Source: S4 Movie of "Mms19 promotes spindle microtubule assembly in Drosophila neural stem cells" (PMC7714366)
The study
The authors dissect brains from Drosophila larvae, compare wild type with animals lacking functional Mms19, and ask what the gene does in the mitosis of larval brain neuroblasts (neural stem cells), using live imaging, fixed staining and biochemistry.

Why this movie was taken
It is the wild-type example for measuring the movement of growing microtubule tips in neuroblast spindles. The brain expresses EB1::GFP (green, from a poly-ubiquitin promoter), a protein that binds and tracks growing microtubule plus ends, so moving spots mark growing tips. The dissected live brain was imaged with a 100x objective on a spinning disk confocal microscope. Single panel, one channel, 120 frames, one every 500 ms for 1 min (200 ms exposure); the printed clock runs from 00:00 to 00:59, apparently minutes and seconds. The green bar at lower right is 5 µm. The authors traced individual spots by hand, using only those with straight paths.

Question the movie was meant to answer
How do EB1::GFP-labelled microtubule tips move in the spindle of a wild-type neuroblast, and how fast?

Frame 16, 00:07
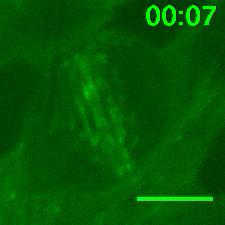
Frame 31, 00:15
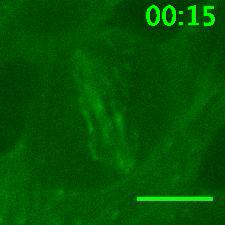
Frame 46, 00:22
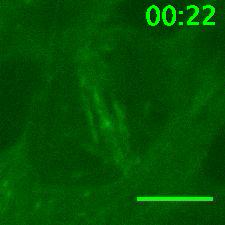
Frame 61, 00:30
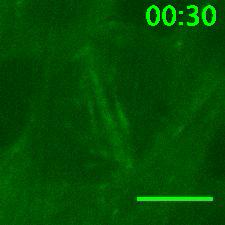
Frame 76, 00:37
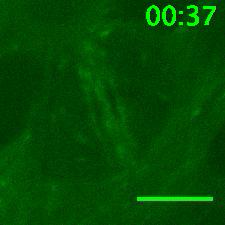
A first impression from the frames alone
Many growing tips run from the equator toward the nearer pole. Seen: EB1 signal moves both ways in each half-spindle, including a streak going toward the narrower pole until about 00:13 and another on the outer fibre at 00:32-00:37, both near 0.25 µm/s. Known: EB1 marks growing plus ends, and poleward flux in other fly cells is several times slower, so sliding old lattice does not explain this. Inference: these microtubules either grew past the equator from the opposite pole or started inside the spindle. If poleward-growing tips are as common as outward ones, the array is far more antiparallel than a simple two-aster spindle. Pooling both classes by hand tracing would also mix two populations in any speed comparison with mutants.

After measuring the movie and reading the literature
Microtubule tips grow both ways in half-spindles
In one dividing fly brain stem cell, growing microtubule tips run from the middle of the spindle toward the nearer pole about as often as they run outward from the poles, something the authors also saw and drew as arrows in Fig 4A but did not count.

A simple two-aster picture of the spindle has growing plus ends moving away from each pole. The first reader saw the opposite motion too, EB1 signal running from the equator toward the nearer pole. In the one wild-type cell available, that is real. After drift removal, kymographs show oblique lines of both signs in both half-spindles. The outer-fibre streak at about half a minute moves poleward at 0.27 µm/s and is above background in 19 of 19 frames. Straight-line detection over 8.5 s gives 97 poleward and 56 outward lines, against 6-13 per class and half in a time-shifted null; injected comets show the detector slightly disfavours poleward movement. A de-duplicated method gives 27 poleward, 22 outward and 12 crossing tracks, but its null gives 10-12, 8-14 and 1-3. Poleward tips are thus common, about as common as resolvable outward ones; a firm excess is not shown.

What these tips come from is untested, as no marker or depletion is available. Speed argues against sliding of old lattice: flux in fly S2 cells is 0.05 µm/s, while these tips move at about 0.25, like outward tips. EB1 biology then implies growing plus ends of opposite polarity. Crossing tracks exceed the null, so some probably come from the far side. Others appear within a micrometre of the equator, 17 against 6-8 by chance, but comet signal is weakest there, so these may be crossing tips that were lost. A mixture is the best inference.

The mutant movie repeats this only partly. Lines give 53/65 and 25/74 poleward/outward, but extended poleward tracks do not exceed their null (23 against 34). The wild-type/mutant contrast is a weak lead from one cell each. The concern that pooling mixes two speed populations is unsupported: directional differences span zero in both genotypes, although the intervals reach about 0.05 µm/s.

The authors knew the main point. By my reading, arrows in Fig 4A and 4B include poleward ones, and their review reply says that tips travel from the metaphase plate towards centrosomes in both genotypes. Fig 2, S5 and S6 Figs add nothing on direction. Related behaviour is known: EB3 spots enter the opposite half in human spindles, and EB1 puncta move both ways in regrowing S2 spindles. The finding is correct, ordinary and in the source; only a one-cell count is added.

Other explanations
1. Sliding of old lattice or minus ends pushed poleward: very unlikely (<3%). S2 pre-anaphase flux is 0.05 µm/s (PMC3080273) and kinetochore-nucleated half-spindles in spermatocytes move away at 1.1 µm/min, about 0.02 µm/s (PMC4042853), against 0.2-0.27 µm/s here. Neither rate was measured in neuroblasts; a flux contribution added to growth is not excluded.
2. Unrelated spots entering focus one after another: very unlikely for the population (<5%), since 44-53 poleward 8.5 s lines per half compare with 6-13 in the null and 22-24 longer lines with 0-5. It does explain some items: 10-12 of 27 extended poleward tracks are expected by chance, and the 15-31 s streak is broken.
3. Stage drift: rejected; about 0.02 µm/s, removed, and it cannot make opposite motions in the two halves.
4. Detector bias or hidden outward tips: the detector slightly favours outward, but crowding near poles and fibres that fan off the axis may hide outward tips. This weakens any claim of an excess, not the presence of poleward tips.
5. Spindle already past metaphase: not supported, no clear elongation, but one minute without a chromosome marker cannot exclude it.

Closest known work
Nearest is the source itself, PMC7714366 (opened): apparently same cell, same statement in the review file and arrows in Fig 4. What is left as new is only the direction count in one cell.
PMC7924949 (opened, passages): human metaphase, EB3 spots pass sister kinetochores into the opposite half, 1.8 per min per bridging fibre, 19 µm/min (0.32 µm/s). Same kind of tip by crossing; other organism, no outward count in the passages read.
PMC9323100 (opened, passages): S2 cells, EB1-GFP puncta move along short paths both away from and toward kinetochores during regrowth; untreated and reformed spindles show comets moving from poles to equator. Differs in being regrowth and uncounted.
PMC3080273 (opened, passages): EB1 dispersed in S2 half-spindles in anaphase B, flux 0.05 µm/s; single-tip direction not in the passages read.
PMC4042853 (opened, passages): spermatocyte kinetochore-nucleated half-spindles have plus ends nearest chromosomes; opposite polarity.
PMC9640188 (abstract opening only): augmin-nucleated bridging fibres in human cells.

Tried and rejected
Frame-permuted null: destroys temporal smoothness, replaced by block time-shift. 6.5 s lines at low threshold: null counts 54-74 per class in the half-spindles, too high to use. Extrapolation across the equator: no consistent excess on the far side for either class; this counts against simple crossing but tracks selected away from the equator fade both ways, so not decisive. Mirrored movie: classes swap approximately, not exactly. First injection: uneven, 72 down and 54 up over base 33/34; repeated by half and direction. Adaptive extension null: shows that a sizeable part of wholly poleward and outward tracks could be chance; crossing tracks stand well above it in wild type. Poleward excess in the upper centre is not steady in the energy measure: sign reverses at 1.7 µm in the second 30 s.

